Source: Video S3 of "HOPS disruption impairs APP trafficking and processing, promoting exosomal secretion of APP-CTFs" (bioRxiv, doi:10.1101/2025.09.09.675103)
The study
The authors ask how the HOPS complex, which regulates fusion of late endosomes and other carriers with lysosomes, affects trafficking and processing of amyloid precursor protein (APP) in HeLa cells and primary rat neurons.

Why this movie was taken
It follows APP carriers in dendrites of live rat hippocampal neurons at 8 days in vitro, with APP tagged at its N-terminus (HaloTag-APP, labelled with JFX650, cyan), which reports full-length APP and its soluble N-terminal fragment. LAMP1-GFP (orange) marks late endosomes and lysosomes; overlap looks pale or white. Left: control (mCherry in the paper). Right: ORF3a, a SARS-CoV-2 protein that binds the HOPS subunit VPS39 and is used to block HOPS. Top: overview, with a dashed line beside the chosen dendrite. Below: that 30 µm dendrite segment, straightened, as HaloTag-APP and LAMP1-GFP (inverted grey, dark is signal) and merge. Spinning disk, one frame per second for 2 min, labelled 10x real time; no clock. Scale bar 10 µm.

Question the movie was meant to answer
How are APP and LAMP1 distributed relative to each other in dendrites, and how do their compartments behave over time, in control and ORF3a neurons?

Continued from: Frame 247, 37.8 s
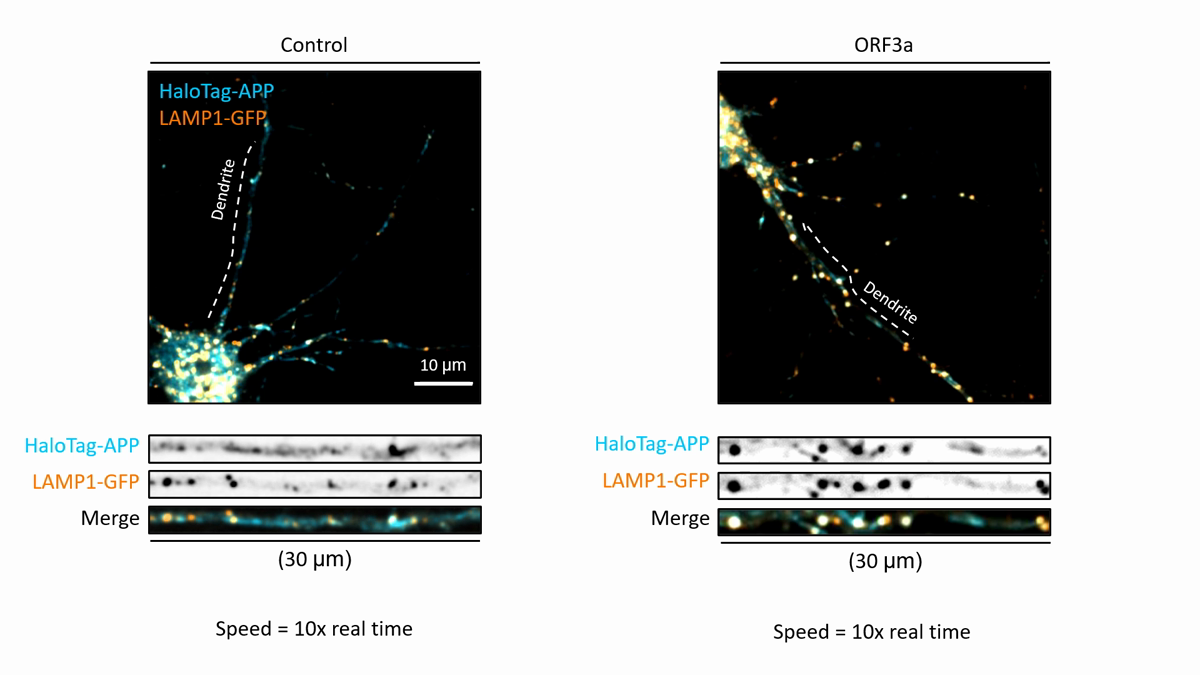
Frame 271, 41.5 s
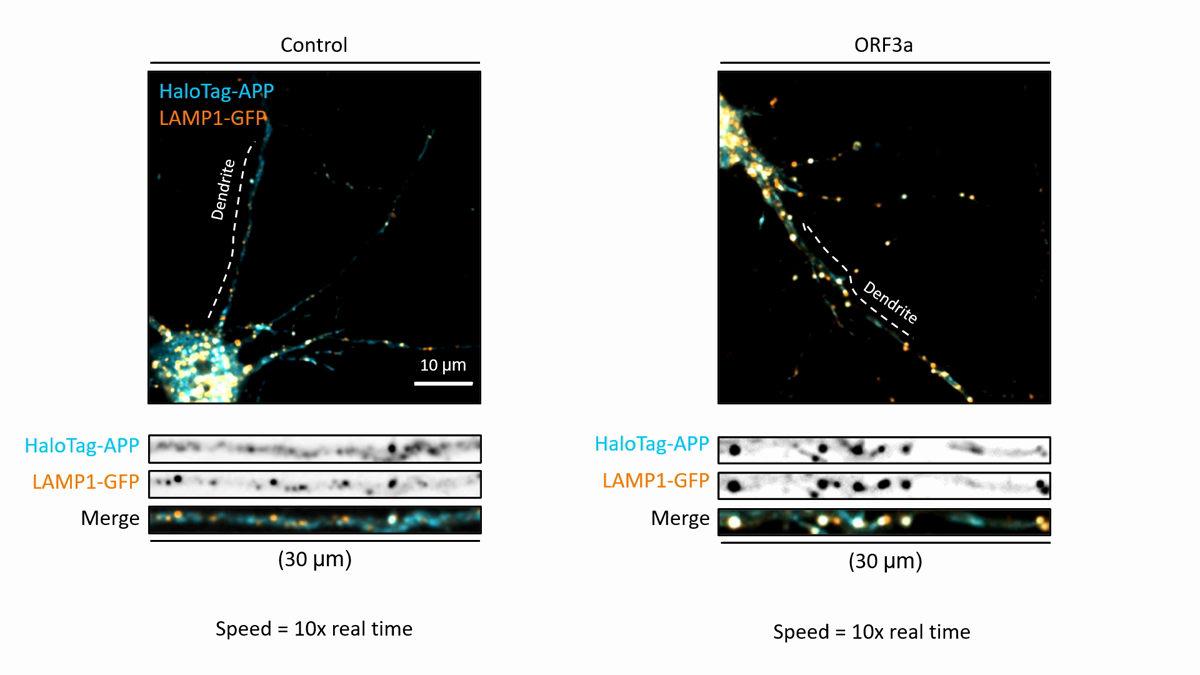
LAMP1-rich organelles in the control dendrite cross twice more and separate, so close contact still does not commit endolysosomes to fuse. The two that lay side by side part at once: the small one runs outward at about 2 µm/s, slowing past stationary organelles in mid-dendrite, and ends near 18 µm. The returning runner continues inward, meets another outgoing LAMP1 organelle about 5.5 µm from the soma, and the two form one elongated body for about a second. They then part slowly. One goes on inward to about 2.5 µm from the soma; the other accelerates outward to about 2 µm/s and ends near 11 µm. The slightly brighter one is on the outer side before and on the soma side after, which favours passing, though reversal cannot be excluded. Both carry little APP. The larger organelle nearest the soma is lost at that end, probably entering the soma.

The landmark stays anchored as a compact, double-positive peak, while the APP mass beside it breaks into patches just beyond it with little matching LAMP1. This supports APP carriers gathering alongside rather than wholesale uptake. Mid-dendrite APP also shifts toward the landmark, then disperses, probably in LAMP1-poor carriers.

The ORF3a dendrite is still a held image.

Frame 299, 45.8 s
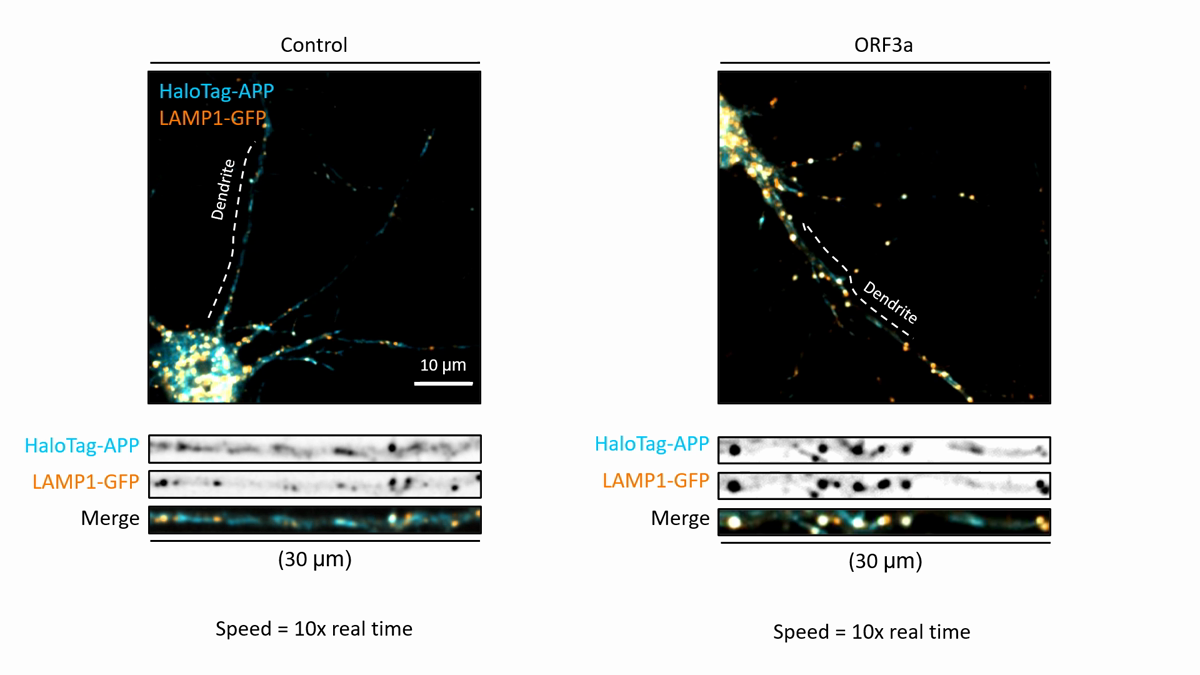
Two LAMP1 organelles in the control dendrite run outward past the anchored landmark one after the other, so this site is something they go by rather than an obligatory fusion stop. The first comes from about 4 µm on the soma side, aligns with the landmark for about a second, and is next seen about 1.5 µm beyond it. The second, which had set out from near the soma, follows a second or two later at about 2 µm/s and also emerges. Both are then about 3.5 µm beyond, nearly side by side, and one comes to rest about 5.5 µm beyond. Their steady pace on both sides of the landmark favours passage over fusion followed by fission, although identity is briefly lost during each alignment. Another LAMP1 organelle leaves mid-dendrite and runs inward about 8 µm.

The landmark keeps its APP, while the APP patches just beyond it thin out, supporting carriers gathered alongside. A concentrated APP patch forms about 5 µm to its soma side, over only a faint, stationary LAMP1 organelle, so it is probably mainly secretory or early endosomal. Near the soma, a bright LAMP1 organelle drifts inward, then stalls near that end.

The ORF3a dendrite is still a held image.

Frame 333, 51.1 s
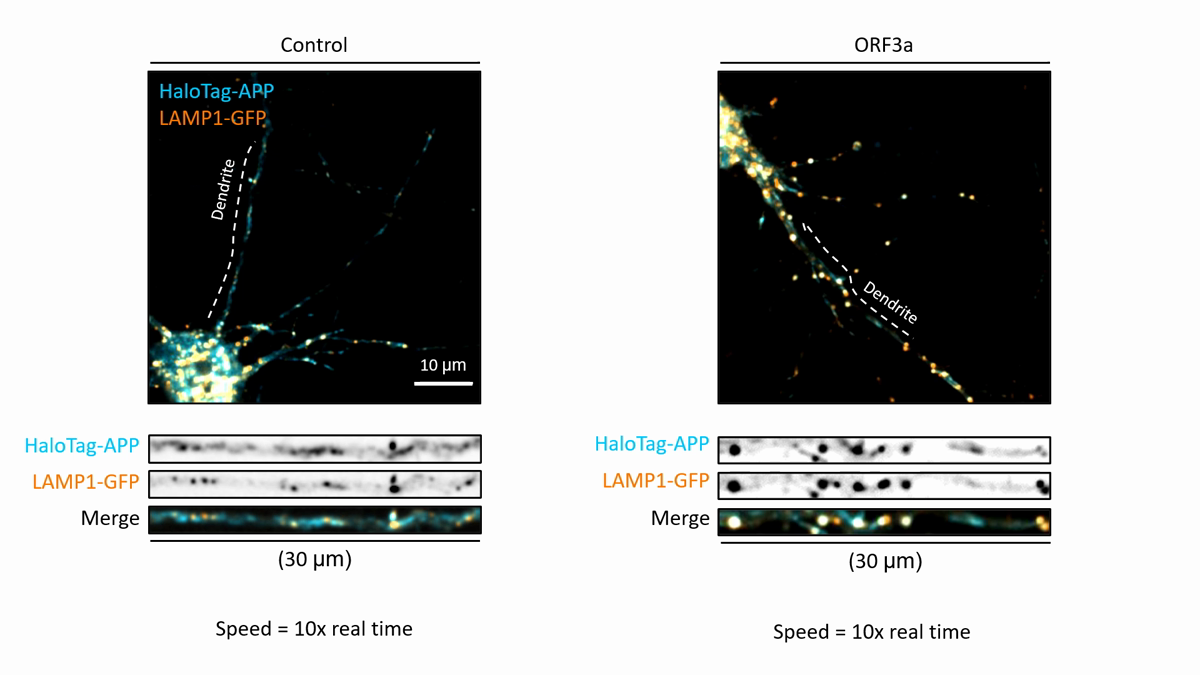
Endolysosomes in the control dendrite use the anchored landmark as a waypoint, not an endpoint: one LAMP1 organelle passes it toward the soma and a larger one then comes in beside it. The first starts about 1.5 µm beyond the landmark, aligns with it for about 4 s, emerges on its soma side and ends about 6 µm inward. Its steady approach and exit favour passing over fusion followed by fission.

Meanwhile, a large LAMP1-rich organelle enters from the outer end, slips past a smaller stationary one and advances about 7 µm in regular steps of roughly 1 µm per second, as expected of sustained motor transport. Direction alone does not name the motor, because dynein carries dendritic late endosomes both ways (PMC10035078). It finishes alongside the landmark across the dendrite's width, on the opposite side from the landmark's compact APP peak. It carries comparatively little APP, so this is contact without evident content mixing; fusion remains undecided.

The APP patch on the landmark's soma side spreads out, probably as several carriers. Near the soma, small LAMP1 organelles gather, then move outward.

The ORF3a dendrite is still a held image.

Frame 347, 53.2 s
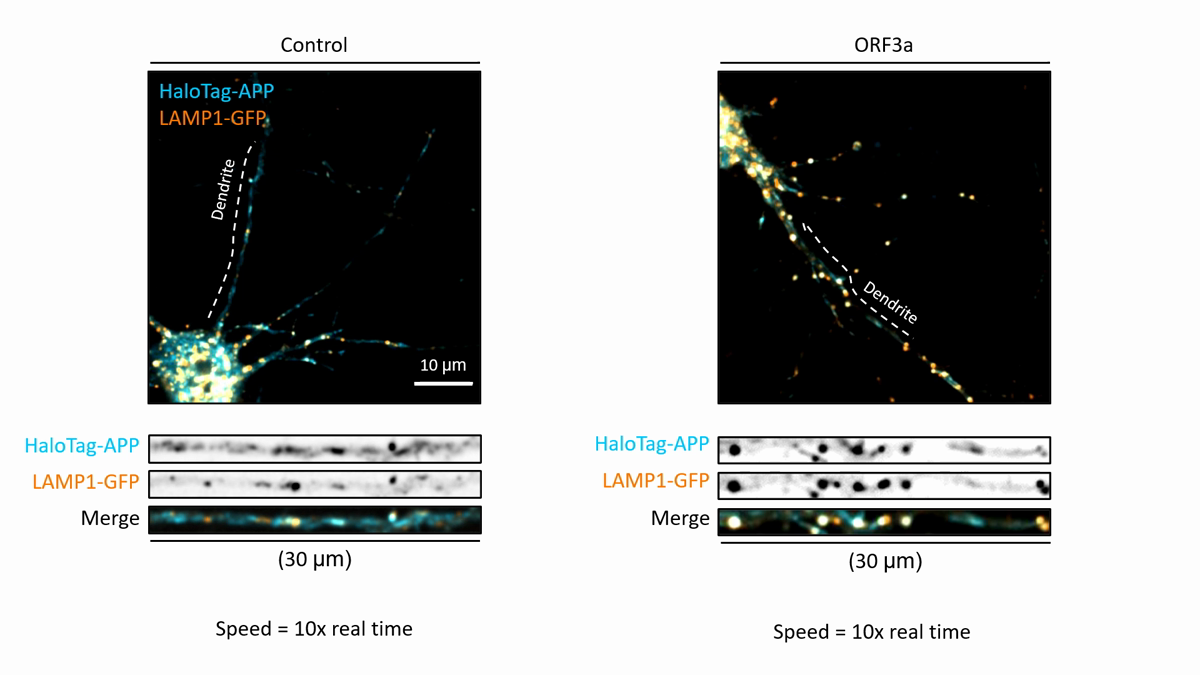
The large LAMP1-rich endolysosome in the control dendrite leaves the anchored landmark and keeps travelling toward the soma, so their contact did not end in complete fusion. It covers about 9 µm, fast at first and then at roughly half that pace or less, probably because drag or brief tethering slows its motor-driven run as it comes up against smaller LAMP1 organelles. The landmark stays behind with its LAMP1 and strong APP. This settles the question left open last time, though a small content exchange would not be seen.

The traveller also passes a compact APP patch about 5 µm to the soma side of the landmark without carrying it off. It overlaps APP more clearly at the end, but there it lies over an APP-containing stretch, so uptake cannot be inferred.

From the soma side, a fainter LAMP1 organelle probably advances about 4 µm outward and ends some 3 µm from the incoming one, consistent with two-way transport.

The ORF3a dendrite remains identical.

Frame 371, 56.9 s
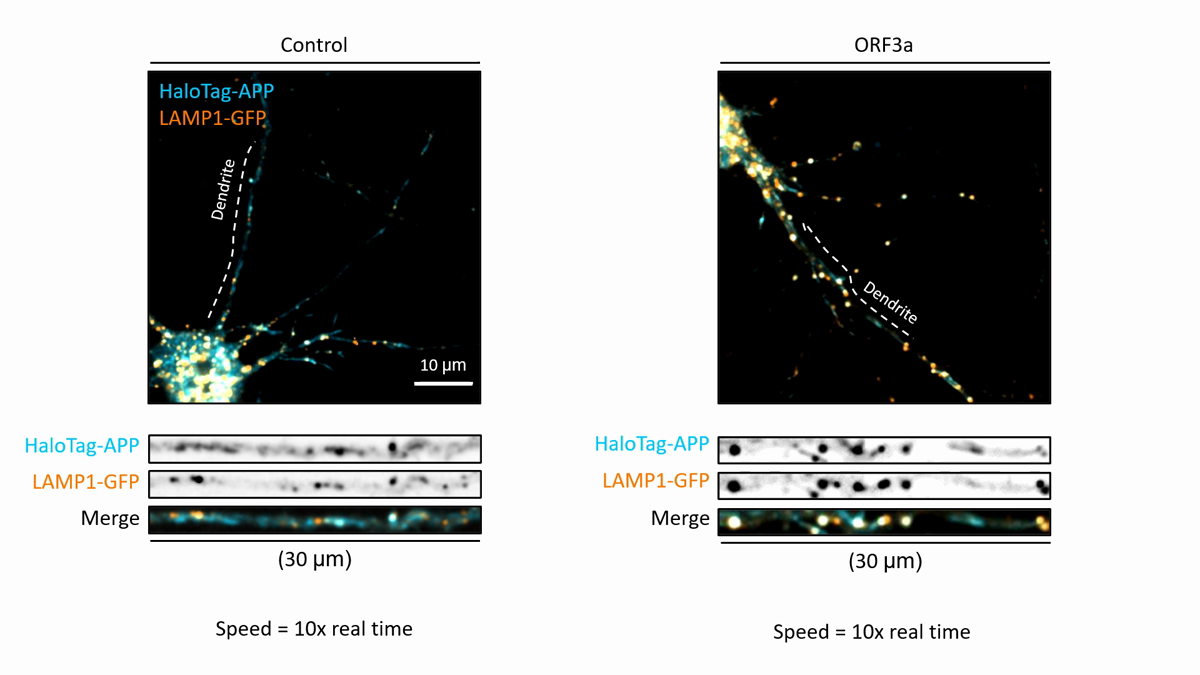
The large LAMP1-rich endolysosome in the control dendrite keeps heading for the soma, and small ones appear on its outer side after it passes, so the traffic it ran into slowed it but did not capture it. It covers almost 9 µm in about 8 s of biological time, in fairly even steps of about 1 µm per second, consistent with continued motor pulling, and ends about 4.5 µm from the soma end of the segment. The small LAMP1 organelle in front of it briefly forms an elongated body with it, then lies behind. A second small one, coming outward from about 5 µm, crosses it some 8 to 9 µm out and keeps its pace. Passing is the simplest reading of both, though identities are uncertain during contact.

The traveller leaves behind the APP it overlapped last time and again appears LAMP1-dominated. That supports chance overlap over uptake, and the APP patch itself thins and spreads.

The landmark stays put with its APP. On its soma side, LAMP1 organelles draw near a persistent APP patch without clearly merging, and others collect at the soma end.

The ORF3a dendrite is still a held image.

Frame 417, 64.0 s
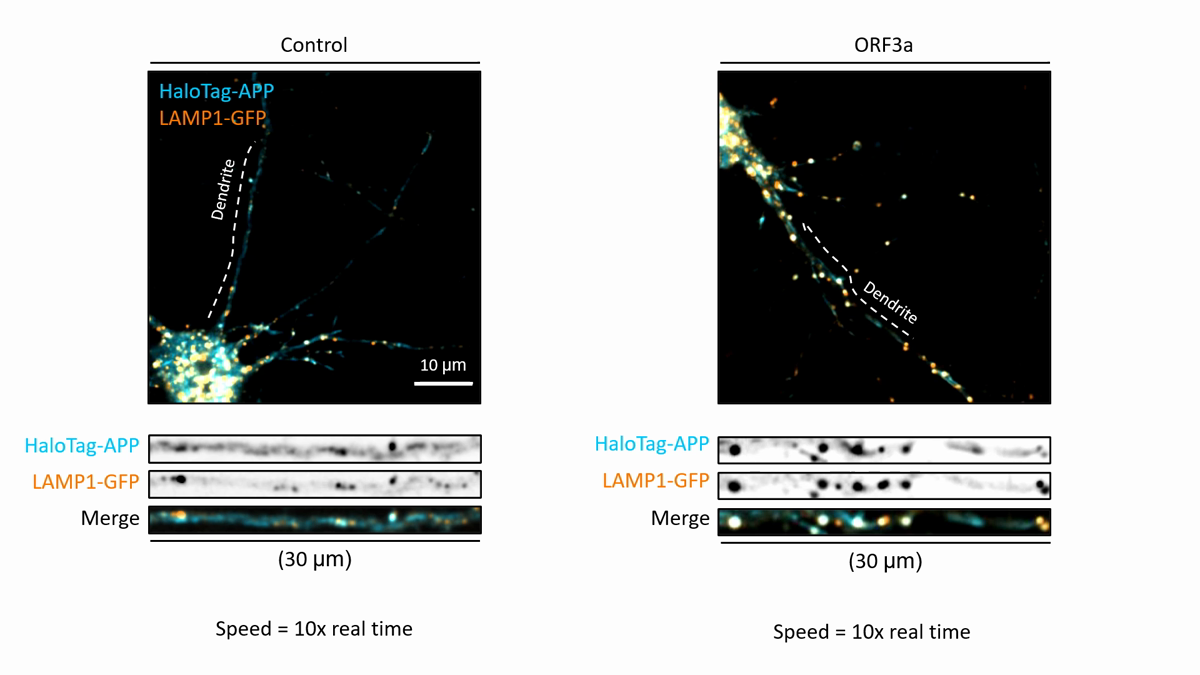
The large LAMP1-rich endolysosome in the control dendrite makes a last advance of about 1.7 µm in 2 s of biological time and ends just under 3 µm from the soma end. A fainter LAMP1 partner just in front of it keeps a spacing of about 0.7 µm, so the two are probably tethered and hauled together, with another small LAMP1 organelle a micron or two farther ahead. Farther out, a small LAMP1 organelle runs outward onto the APP patch about 5 µm short of the landmark, and one is next seen about a micron beyond. Passing by is likely, so the overlap with APP may be chance.

All of this happens in the first second or so of playback. Afterwards even faint APP stays fixed, so the final image is held and the stillness is not docking.

The control ends much as it began, with most APP outside mobile LAMP1 organelles and one anchored double-positive landmark. The ORF3a dendrite keeps APP concentrated in large LAMP1 organelles, consistent with blocked HOPS-dependent delivery, but its held image cannot show whether they move, nor prove where trafficking stalls.

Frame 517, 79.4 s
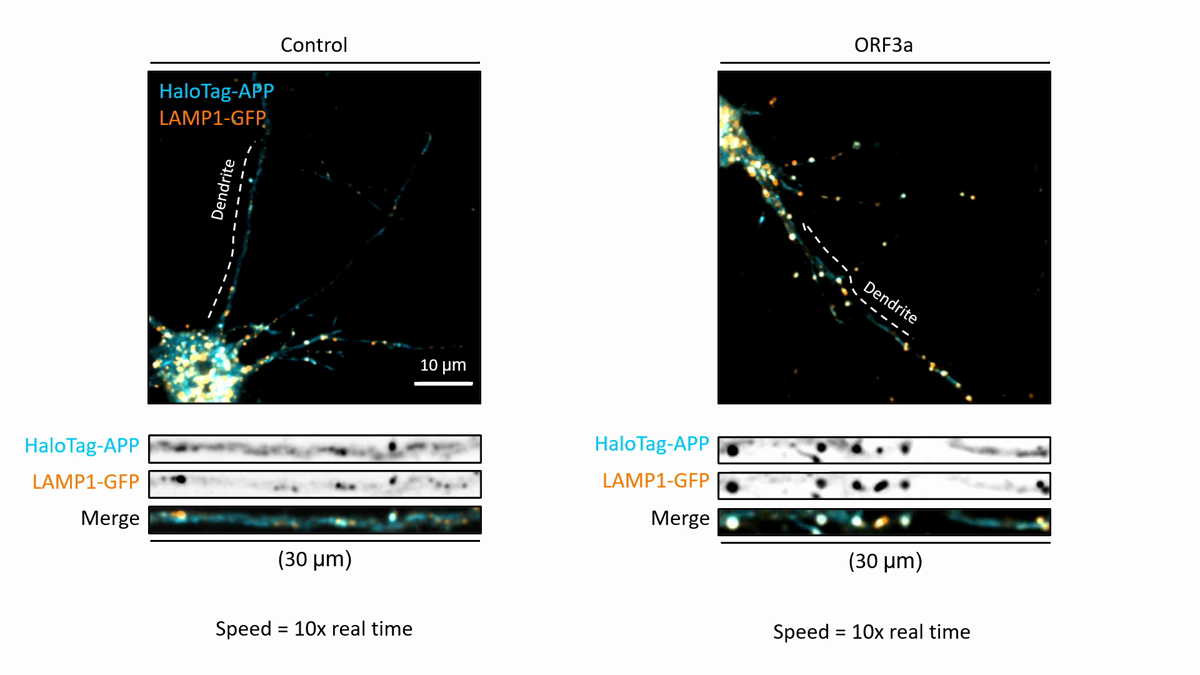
The ORF3a dendrite is now playing while the control is held, and its large endolysosomes are essentially anchored. Organelles about 1.5, 9.5, 12.5 and 17 µm from the soma end stay in place over some 34 s of biological time and keep both markers.

Smaller compartments are not frozen. A small LAMP1 organelle between the second and third large ones leaves its place early, skirts the 12.5 µm organelle along the edge of the dendrite, and within about 10 s settles against the LAMP1-rich body near 15 µm. It is seen beside that body as a separate spot for another 10 s, after which the body is elongated and tilted. Two or more touching organelles explain this best, the more so because the body's compact APP spot fills only part of its LAMP1; late fusion cannot be excluded. The small one passed the 12.5 µm organelle without merging, so movement and contact both continue.

APP thins beside the 12.5 µm organelle. Farther out, patchy, LAMP1-poor APP spreads into a continuous streak, probably moving carriers or tubular endosomes or ER. Transport therefore is not globally stopped; swelling, tethering or poor motor recruitment could each hold the large bodies.

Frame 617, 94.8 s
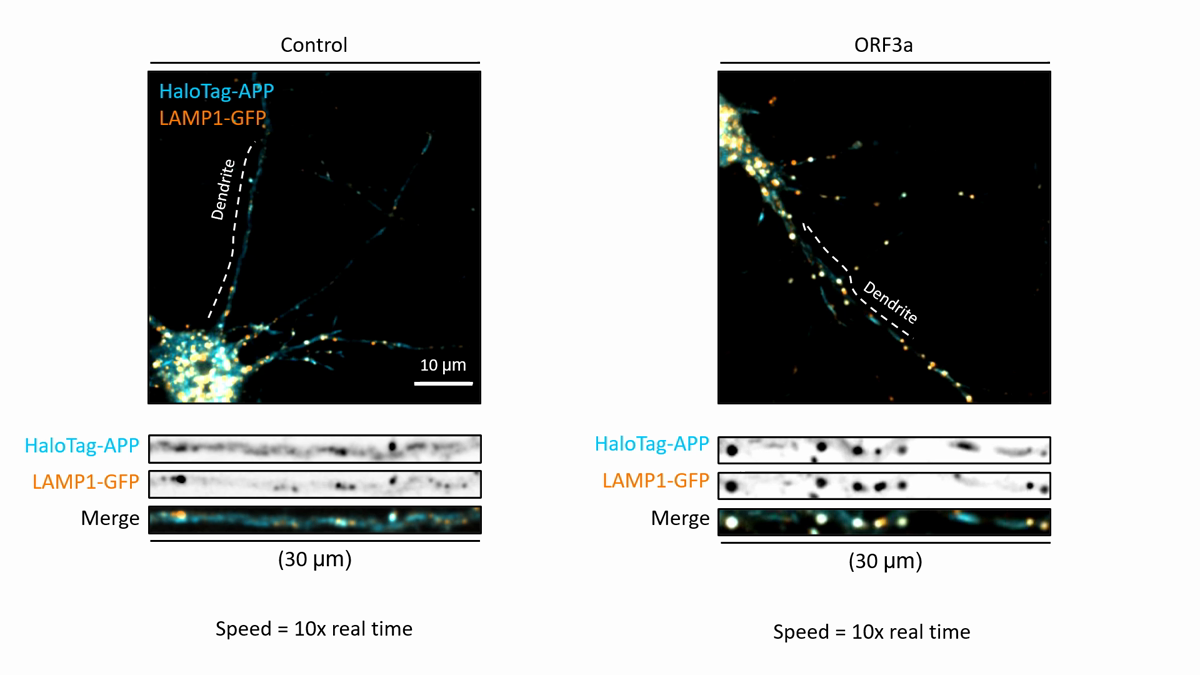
A small LAMP1 organelle in the ORF3a dendrite detaches from the body near 15 µm and travels outward, so motor-driven transport of small endolysosomes persists while the largest stay anchored. About 19 s into these 33 s of biological time it leaves the body, slips past the 17 µm organelle within about 2 s without merging, and reaches about 22 µm, at roughly 0.5 µm/s. The body it left is shorter and rounder, as expected if a touching partner had gone, although fission would look similar. A fainter LAMP1 organelle moves outward from the soma-end body to about 6 µm. At the outer end, another creeps about 1 µm toward the soma, away from its neighbour.

The double-positive organelles near 1.5, 9.5, 12.5 and 17 µm hold position and keep their APP. A small double-positive organelle at the dendrite's edge beside the 9.5 µm body stays distinct, as from the first image. This fits contact without fusion, but control organelles also met without merging, so it does not prove a HOPS block.

Farther out, the continuous APP streak thins, then separates late into a dense patch near 22 µm, with little LAMP1, and an outer remnant. Clustering carriers or a breaking tubule could both do this. The control is still held.

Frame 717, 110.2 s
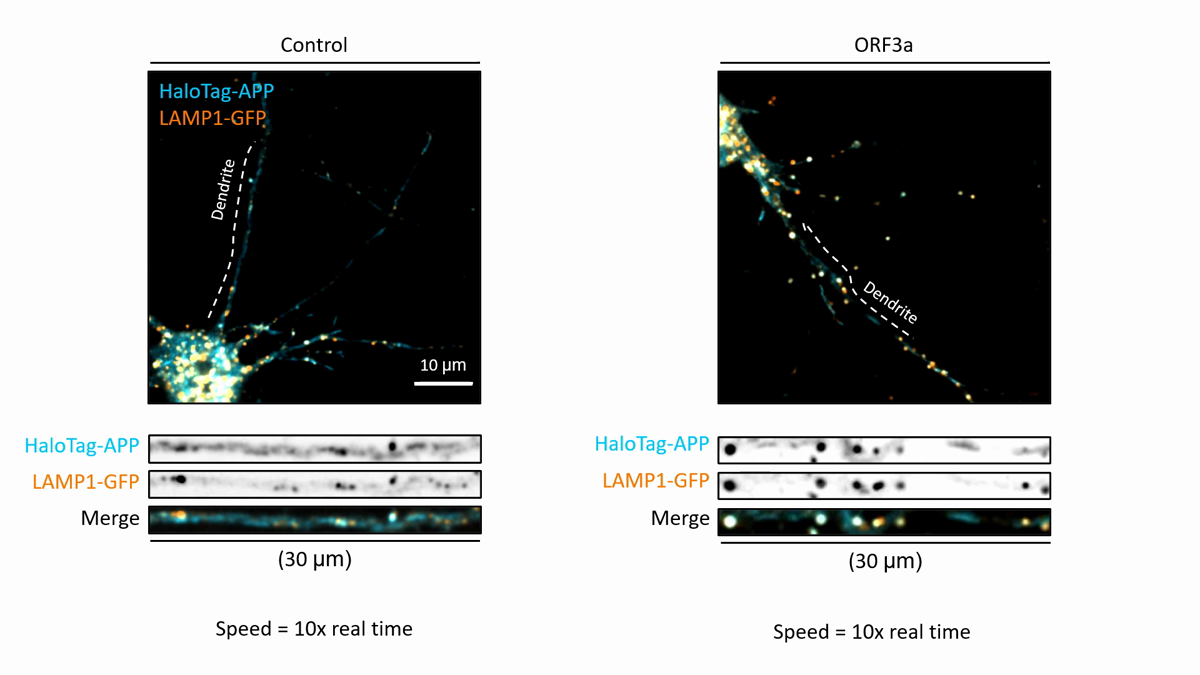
The small LAMP1 organelle in the ORF3a dendrite continues outward and goes past another organelle, so small endolysosomes there still move and still meet without lasting fusion. From beside the APP patch near 22 µm it covers over 5 µm in about 21 s of biological time (roughly 0.3 µm/s), probably on a microtubule, and joins the stationary organelle near 28 µm. They form one body for about 3 s while APP briefly extends beyond it. A separate LAMP1 spot then emerges on the far side and within a second or two reaches the outermost organelle near 29.5 µm, where it is lost. Passage explains the 28 µm encounter best; docking, fusion or exit at the outer end remain open.

The traveller is LAMP1-rich with little APP, and most of the APP patch stays behind and thins, so the two were neighbours rather than one compartment.

Near the soma end, the faint LAMP1 organelle goes out to about 7 µm, turns, and returns to about 2.5 µm, so reversal also persists.

The large double-positive bodies near 1.5, 9.5, 12.5 and 17 µm remain anchored, although the 17 µm one loses much of its APP signal. Size or tethering probably limits these organelles more than any general loss of transport. The control is still held.

